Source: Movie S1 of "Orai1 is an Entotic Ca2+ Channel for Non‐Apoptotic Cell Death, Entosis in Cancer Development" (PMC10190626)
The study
The authors work on entosis, a process in which one living cell enters a neighbour of the same type, in human MCF7 breast cancer cells. They detach the cells, keep them in suspension, film pairs and test what calcium and calcium channels do.

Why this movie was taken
It is part of the basic description of calcium in cell pairs. The cells express cytosolic mCherry-GCaMP6s: GCaMP6s (green) gets brighter when calcium rises; mCherry (red) does not respond to calcium and serves as the reference for expression. The movie is a single panel with both colours overlaid. No drug or knockout is mentioned for it. Cells sit in medium with 0.3% low-melting agarose at 37 °C, on a confocal microscope. The text gives intervals of 3-5 min over 100 min for this type of recording; the printed clock (apparently h:min:s) runs from 0 to about 1 h 25 min. Scale bar 5 µm. No label says which cell is the engulfing one and which the invading one.

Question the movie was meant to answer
Does cytosolic calcium change in either cell while the two interact, and if so when and where?

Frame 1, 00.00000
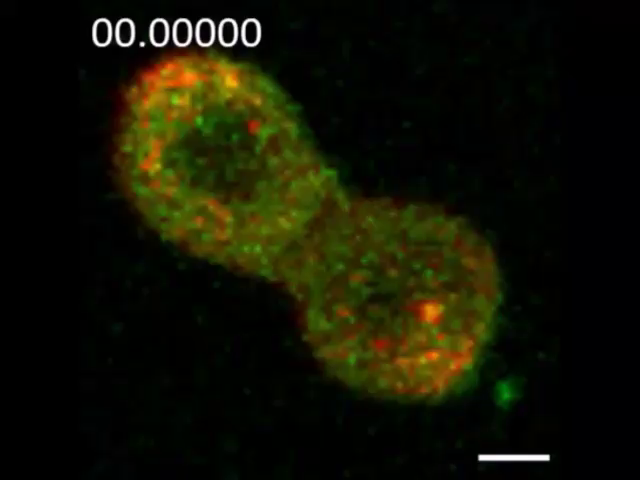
Two MCF7 cells, detached from any substrate, have adhered to each other, the starting point for entosis. In such pairs, E-cadherin junctions are known to hold the cells together, while RhoA-ROCK-driven actomyosin, strongest in the invading cell's cortex away from the contact, helps push the stiffer cell into its softer neighbour. Calcium could feed into this force, for example through calmodulin and myosin light-chain kinase; the movie asks whether it rises in either cell, when and where. A true rise should brighten GCaMP6s without a matching mCherry change.

Here the pair is joined across a neck roughly 9 µm wide, but neither cell encloses the other, so invasion is at most beginning and roles cannot yet be assigned. Both cells seem near resting calcium: GCaMP6s is modest and fairly even through the cytosol, with no clear concentration at the contact, although one frame cannot exclude brief signals. The sensor is sparse in a central zone of the upper cell, probably the nucleus. The mCherry-rich patches, mostly far from the contact, are probably sensor in lysosomes, where mCherry typically outlasts the acid-sensitive GCaMP fluorophore; they should not be read as local calcium differences.

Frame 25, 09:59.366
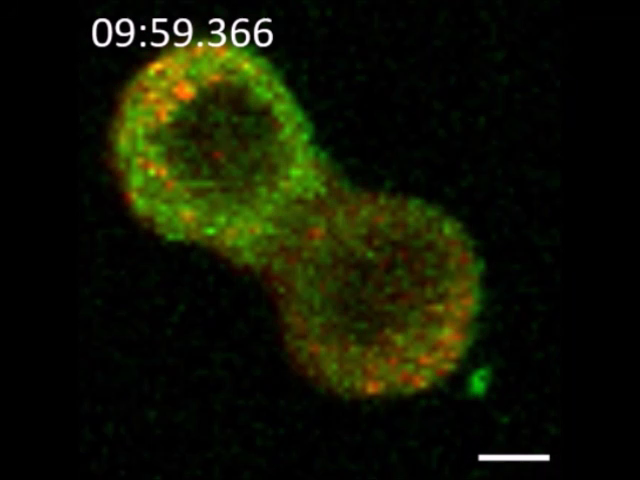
Calcium has risen in one cell of the pair. The upper cell was still near rest at about 5 min, but by 10 min its GCaMP6s is clearly brighter without a matching gain in mCherry, so a focus shift or more sensor is an unlikely cause. The rise fills the cytosol around the nucleus, including the side facing its partner, rather than staying at the contact. Its dark nucleus reflects scarce sensor and says little about nuclear calcium.

The lower cell stays at its earlier level or slightly below, and the step in signal at the contact argues against free calcium spread between the two. Store release, influx through plasma-membrane channels, or both could be the source. With 5 min sampling, this could be a sustained rise or one snapshot of a spike.

Invasion has not visibly advanced: the contact is about as wide as before. The upper cell's bright cytosol flanks a dimmer centre there, perhaps the lower cell beginning to indent it, but roles remain unassigned.

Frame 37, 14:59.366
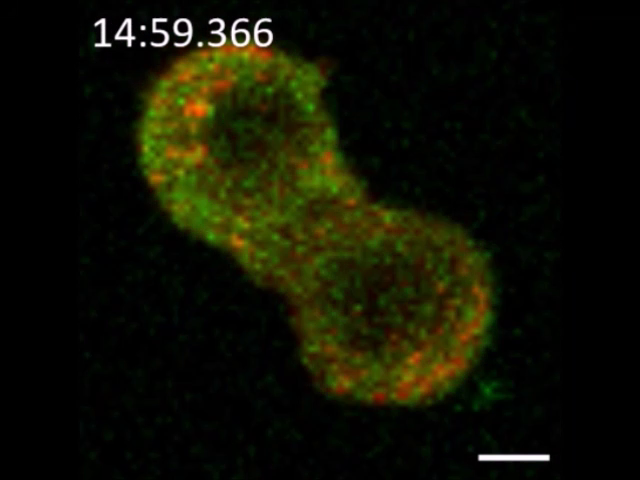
Calcium in the upper cell is falling back toward rest, which favours a transient over a sustained rise. Its GCaMP6s has dimmed around the whole nucleus while mCherry is broadly preserved, so the drop is unlikely to be just a focus shift, although the nuclear profile has changed and the plane may differ somewhat. Recovery looks incomplete, since its cytosol away from the contact still outshines its partner's. SERCA pumps refilling the endoplasmic reticulum and plasma-membrane pumps exporting calcium are the likely route, but a second, unsampled spike cannot be excluded.

The lower cell shows no comparable rise, so the signal has not visibly passed to it with a delay.

The contact is at most slightly wider and neither cell has engulfed the other. The upper cell's brighter cytosol still flanks a dimmer centre there, compatible with indentation by the lower cell, but fading calcium contrast blurs the boundary. A small protrusion on the upper cell's free surface may be a bleb.

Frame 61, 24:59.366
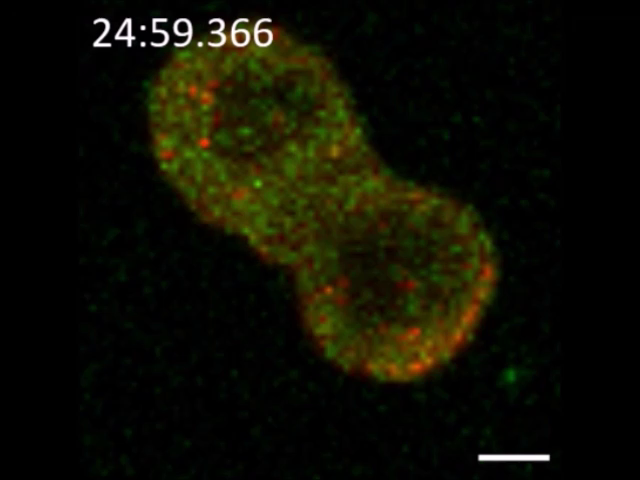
The upper cell has nearly completed its return to resting calcium. Its GCaMP6s was still slightly above its partner's at 20 min but is now almost level with it. mCherry has also weakened there and its bright patches have thinned, so focal drift or organelle movement may contribute; the loss of the green-over-red bias still supports falling calcium.

The three declining samples look like a slow tail, but they need not be one event. In other MCF7 pairs from this study, filmed every 12-14 s with a membrane-tethered sensor, single rises in the engulfing or invading cell lasted under half a minute and could recur every 1.5-2 min. Samples 5 min apart therefore probably caught separate spikes at different phases, though a genuinely slow decline is not excluded. The lower cell has stayed near baseline at every sampled time, so a rise has been caught in only one partner.

The cells are beginning to draw together. Since the start the pair has shortened by roughly 3 µm, and between 20 and 25 min the neck has widened from about 9.5 to 10.5 µm. With calcium now matched, their boundary is hard to trace, so the suspected indentation is neither confirmed nor excluded, and a growing contact without invasion remains possible. The possible bleb is gone, either retracted or out of plane.

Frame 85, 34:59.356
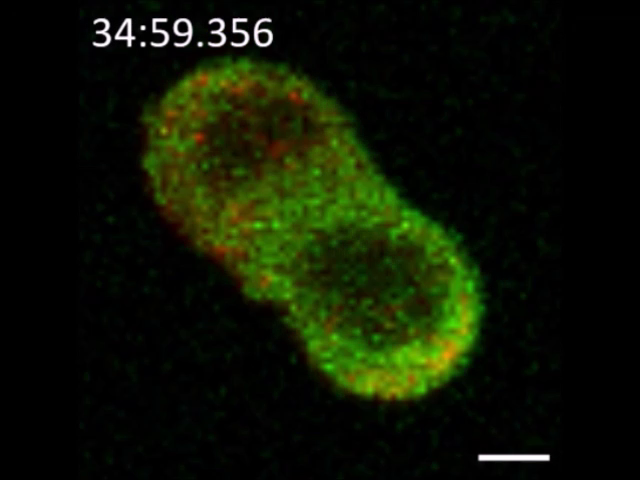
Calcium has now risen in the lower cell, so the signal is no longer confined to one partner. The upper cell fired again first: at 30 min its GCaMP6s had gained roughly 40-50% over its 25 min level, a proportional rise close to that at 10 min, while the lower cell stayed at rest. By 35 min the upper cell has dimmed and the lower one has roughly doubled its GCaMP6s throughout its cytosol, without a matching mCherry gain. The extra brightness at its far end overlaps mCherry-rich cytosol, so it need not mean more calcium there. The order could reflect a delayed signal between partners, but 5 min gaps would hide both the delay and any earlier follower, so independent firing is equally possible.

The alternation also exposes the boundary. The dim dome beneath the upper cell's nucleus at 30 min is roughly the region that brightens with the lower cell at 35 min, supporting the suspected indentation. The lower cell is therefore probably the invader, its front held within the upper cell's flanks. The neck is wider, about 11 µm at 30 min and 12 µm now, but most of the lower cell remains outside. Calcium-activated myosin could help drive it inward, though widening had begun before this rise was sampled and one time point cannot show cause.

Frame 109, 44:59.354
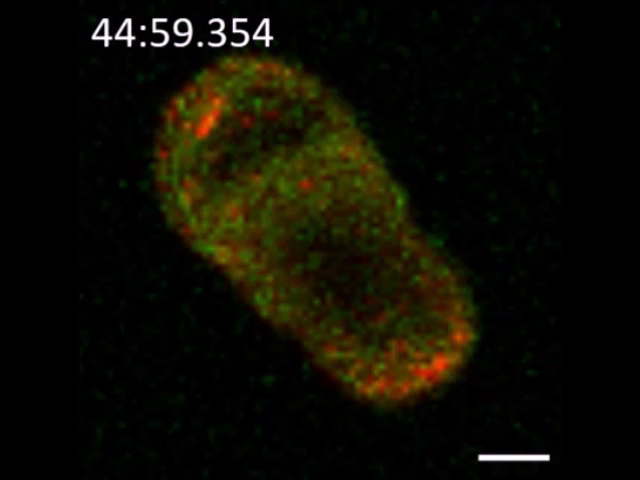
Calcium in the lower cell has returned to rest, and the cell has moved deeper into its partner. Its GCaMP6s had already collapsed by 40 min while the mCherry-rich rear stayed bright, so this is clearance of calcium rather than loss of focus. The return within one 5 min interval sets only an upper limit on the rise's duration, which could have been seconds; it cannot show that this cell clears calcium faster than its partner. By 45 min neither cell shows a raised signal.

The invader role of the lower cell is now better supported. The upper cell's rim has moved along it, shortening its exposed part by roughly 2 µm, mostly between 40 and 45 min. Its sensor-poor nuclear zone reaches into the neck, and the upper cell's nucleus is flattened into a band toward the far side, probably pushed by the advancing front. This advance follows the sampled rise, compatible with calcium priming actomyosin contraction, but the pair was already shortening and its neck widening before 35 min, so the sequence does not identify a trigger.

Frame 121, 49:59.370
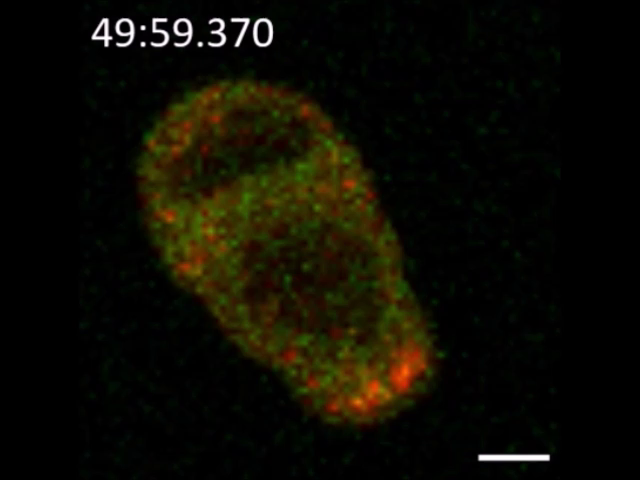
The invading cell keeps moving into its partner while both cells sit near resting calcium. The upper cell's rim has slid further along the invader, by roughly 2-3 µm on one flank and less on the other, and the exposed rear is shorter and narrower. The pair as a whole has shortened by only about 1 µm, so the host is mainly spreading around the invader as the two nest together. The invader's sensor-poor nuclear zone now lies largely between the host's flanks, and the host nucleus remains a flattened band at the far side, supporting the assigned roles.

Advance therefore does not need a large calcium rise at each sampled moment. The 35 min transient may have primed myosin that stays active through RhoA-ROCK, or spikes may have fallen between samples; calcium-independent contraction is equally possible. The mCherry-rich patches now sit more tightly clustered at the exposed rear, probably lysosomes crowded behind the nucleus as it moves inward.

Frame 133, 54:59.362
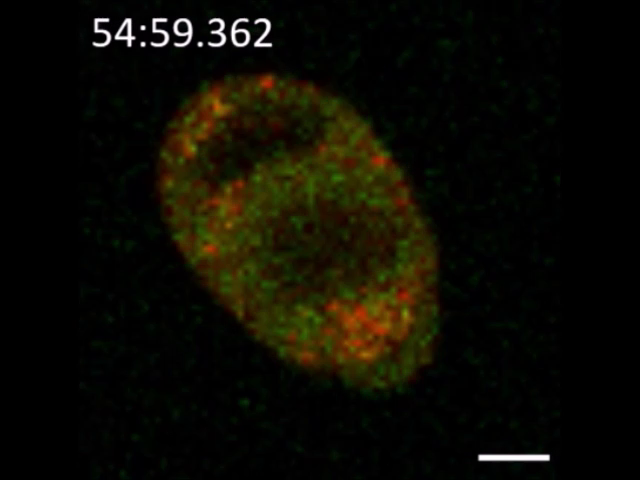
The invading cell has drawn most of its remaining rear into the pair while calcium stays near rest in both cells. The pair is about 2 µm shorter and roughly 2-3 µm wider around the invader's rear, and the shoulder where the host's rim stood out has smoothed into an ovoid outline. The host nucleus now curves as a crescent around the advancing front, a shape typical of entotic hosts, while the invader's nuclear zone lies near the middle of the pair. Full closure cannot be judged from one optical plane.

A small, rounded bulge now projects behind the invader's mCherry-rich patches, which no longer line the rear edge. It is probably a bleb: cytosol pushed out where actomyosin pressure detaches membrane from the cortex, leaving organelles behind. Rear blebbing is known in entotic invaders, though host rim wrapping the rear is an alternative. The bulge's greener tint probably reflects missing mCherry-rich organelles, because GCaMP6s is not brighter there, so no local calcium rise is evident.

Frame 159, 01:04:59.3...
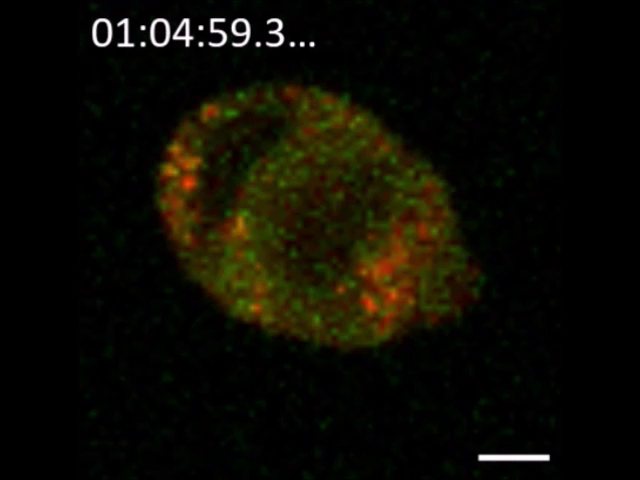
The invader settles further into its host while both cells stay near resting calcium: GCaMP6s does not outpace mCherry in either cytosol or in the rear bulge. By 60 min the host nucleus, invader nucleus and rear organelles had turned together by roughly 25°, so the joined pair rotated as a unit, probably passively in soft agarose. Apart from that turn, the pair has become rounder, and the mCherry-rich organelles lie about 2 µm closer to the host's crescent nucleus, now pressed against its far wall.

The rear bulge remains at 55, 60 and 65 min and projects slightly more. In entotic MCF10A pairs a bleb cycle lasts about 2 min, and the invader later forms an actin-rich, uropod-like structure at its rear [PMC4091095], so the earlier single-bleb reading is weakened. Repeated blebbing at a weak cortical site, a uropod-like rear, or invader cytosol squeezed out behind a constricting host rim could each give a persistent bulge; without an actin marker they cannot be ranked. If it belongs to the invader, engulfment is still incomplete, but without a membrane marker its ownership is uncertain.

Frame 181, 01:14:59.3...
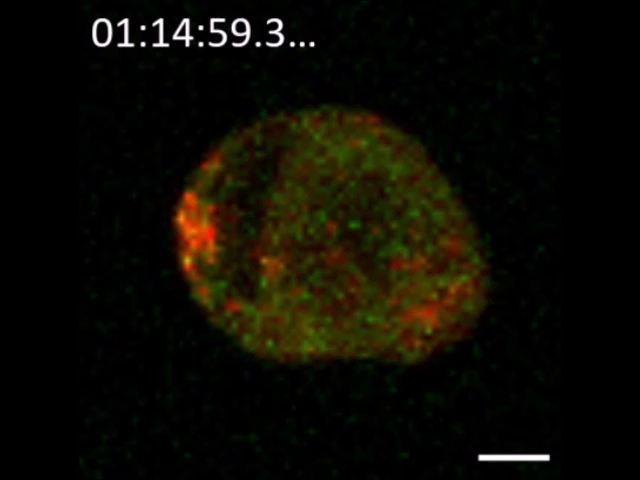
The narrow rear bulge has been absorbed into a broad, smooth cap while both cells remain near resting calcium, with no gain in GCaMP6s over mCherry at 70 or 75 min. The step at its base was already mostly gone by 70 min. By 75 min mCherry-rich organelles, dimmer and more dispersed, lie near the rear edge again. This weakens the idea of a tail held behind a constricting host rim. A blebbing region whose cortex re-formed, letting cytosol and organelles mix back in, fits better and would make the cap the invader's, though a plane change could also hide the step.

The host's nucleus and organelles have turned by roughly 10-20°, the invader's rear organelles by less, so internal rearrangement or a tilt probably adds to any turn of the whole pair. The pair has shortened by only about 1 µm, so invasion has slowed. The host nucleus remains a crescent around the front, and the host's probable lysosomes have clustered in the thin cytosol outside it. The invader's nuclear zone is less distinct, probably through rotation or focus. Closure still cannot be judged.

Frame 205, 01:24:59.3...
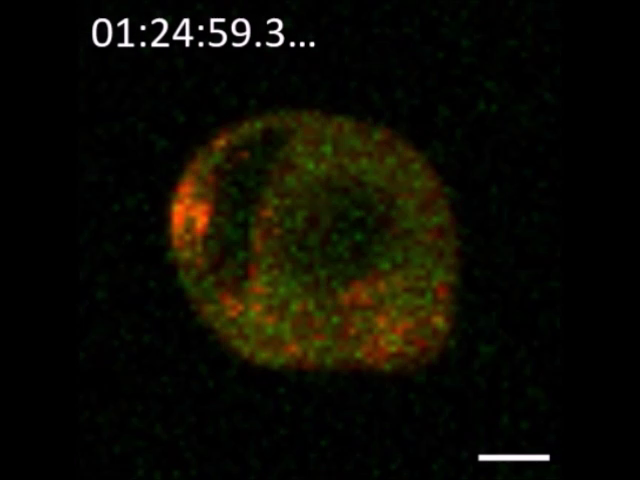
The invader is now nested deeply in its host, and both cells remain near resting calcium: at 80 and 85 min GCaMP6s shows no gain over mCherry in either cytosol. The rear cap has become blunter over both 5 min steps, leaving the pair rounder but less than 1 µm shorter, so inward movement has nearly stopped. Slow cortical contraction, a little further nesting or both could do this. The invader's round nuclear zone is distinct again, so its earlier loss was probably rotation or focus. It sits close to the host nucleus, which remains a crescent around the front, while the invader's mCherry-rich organelles gather behind its nucleus.

Across the movie, raised calcium was caught throughout the cytosol of the host at 10 and 30 min, then of the invader at 35 min, without a visible hotspot at the contact. No raised sample fell in the faster inward movement of 40-55 min, but that does not show low calcium then: in other pairs from this study spikes last under half a minute, so most would fall between samples. Repeated brief spikes, a priming role and no causal role all remain open. No sealed vacuole is resolved, so complete engulfment remains unproven.

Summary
In entosis, cadherin-based adhesion joins two cells, and RhoA-ROCK-driven actomyosin is known to help the stiffer cell push into its softer neighbour. Calcium could add to this force through myosin light-chain kinase. Here two MCF7 cells began as an adherent pair near resting calcium. The upper cell, later judged the host, showed a cytosol-wide GCaMP6s rise at 10 min, lower values over the next 10-15 min, then a second rise at 30 min of similar proportional size. The lower cell, probably the invader, roughly doubled its GCaMP6s at 35 min and was back near rest by 40 min.

The cells drew together gradually at first: by 35 min the pair had shortened from about 33 to 30 µm and the neck had widened from about 9 to 12 µm. Faster inward movement came at 40-55 min, when the host's rim advanced along the invader and the host nucleus, already flattening, curved into a crescent around its front. A bulge behind the invader persisted at 55-65 min, then merged into a smooth cap. By 85 min the pair was compact and the invader deeply nested, though closure was not resolved.

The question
Partly answered. Cytosolic calcium does change, in both cells: in the host at 10 and 30 min, with intermediate values between, and in the invader at 35 min. GCaMP6s brightened without matching mCherry gains, arguing against focus or expression changes. Each rise filled the cytosol, with no visible hotspot at the contact. No comparable rise was sampled from 40 to 85 min. That absence says little: in other pairs from this study, filmed every 12-14 s with a membrane-tethered sensor, spikes in engulfing and invading cells lasted under half a minute and could recur every 1.5-2 min. Sampling every 5 min therefore probably missed most spikes, and neither frequency, duration nor order between cells can be read from it. The GCaMP6s-to-mCherry baseline also drifts down over the movie, perhaps through bleaching, the overlay gives no calibrated ratio, and roles are inferred from shape. One untreated pair cannot show that calcium drives invasion, particularly as the cells were already converging before the invader's sampled rise.

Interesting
1. The cells' sampled calcium rises were mostly out of step: each cell was bright while its partner was near or returning to rest. They may be weakly coupled and spike independently, as repeated brief spikes sampled sparsely would give this pattern. Confidence: high for separate rises, low for order or any difference in recovery. Test: second-scale ratiometric imaging of both cells, gap-junction and purinergic blockers, store-operated channel block in one cell, and local uncaging.

2. The rear bulge excluded mCherry-rich organelles and outlasted the roughly 2 min bleb cycle reported in entotic MCF10A cells [PMC4091095]. It could reflect repeated blebbing at a weak cortex, the actin-rich uropod described behind such invaders, or cytosol held behind the host's rim. Confidence: moderate that it persisted, low on mechanism and owner. Test: differently labelled cells with membrane, F-actin and myosin markers, fast 3D imaging, and ROCK inhibition.

3. The host nucleus became a crescent while mCherry-rich organelles, probably lysosomes, clustered outside it by 85 min. The invader may compress the nucleus and displace organelles, perhaps with centrosome repositioning. Confidence: high for nuclear shape, low for lysosome identity or purpose. Test: nuclear, LAMP1 and centrosome markers, with lamin A/C depletion or dynein inhibition.

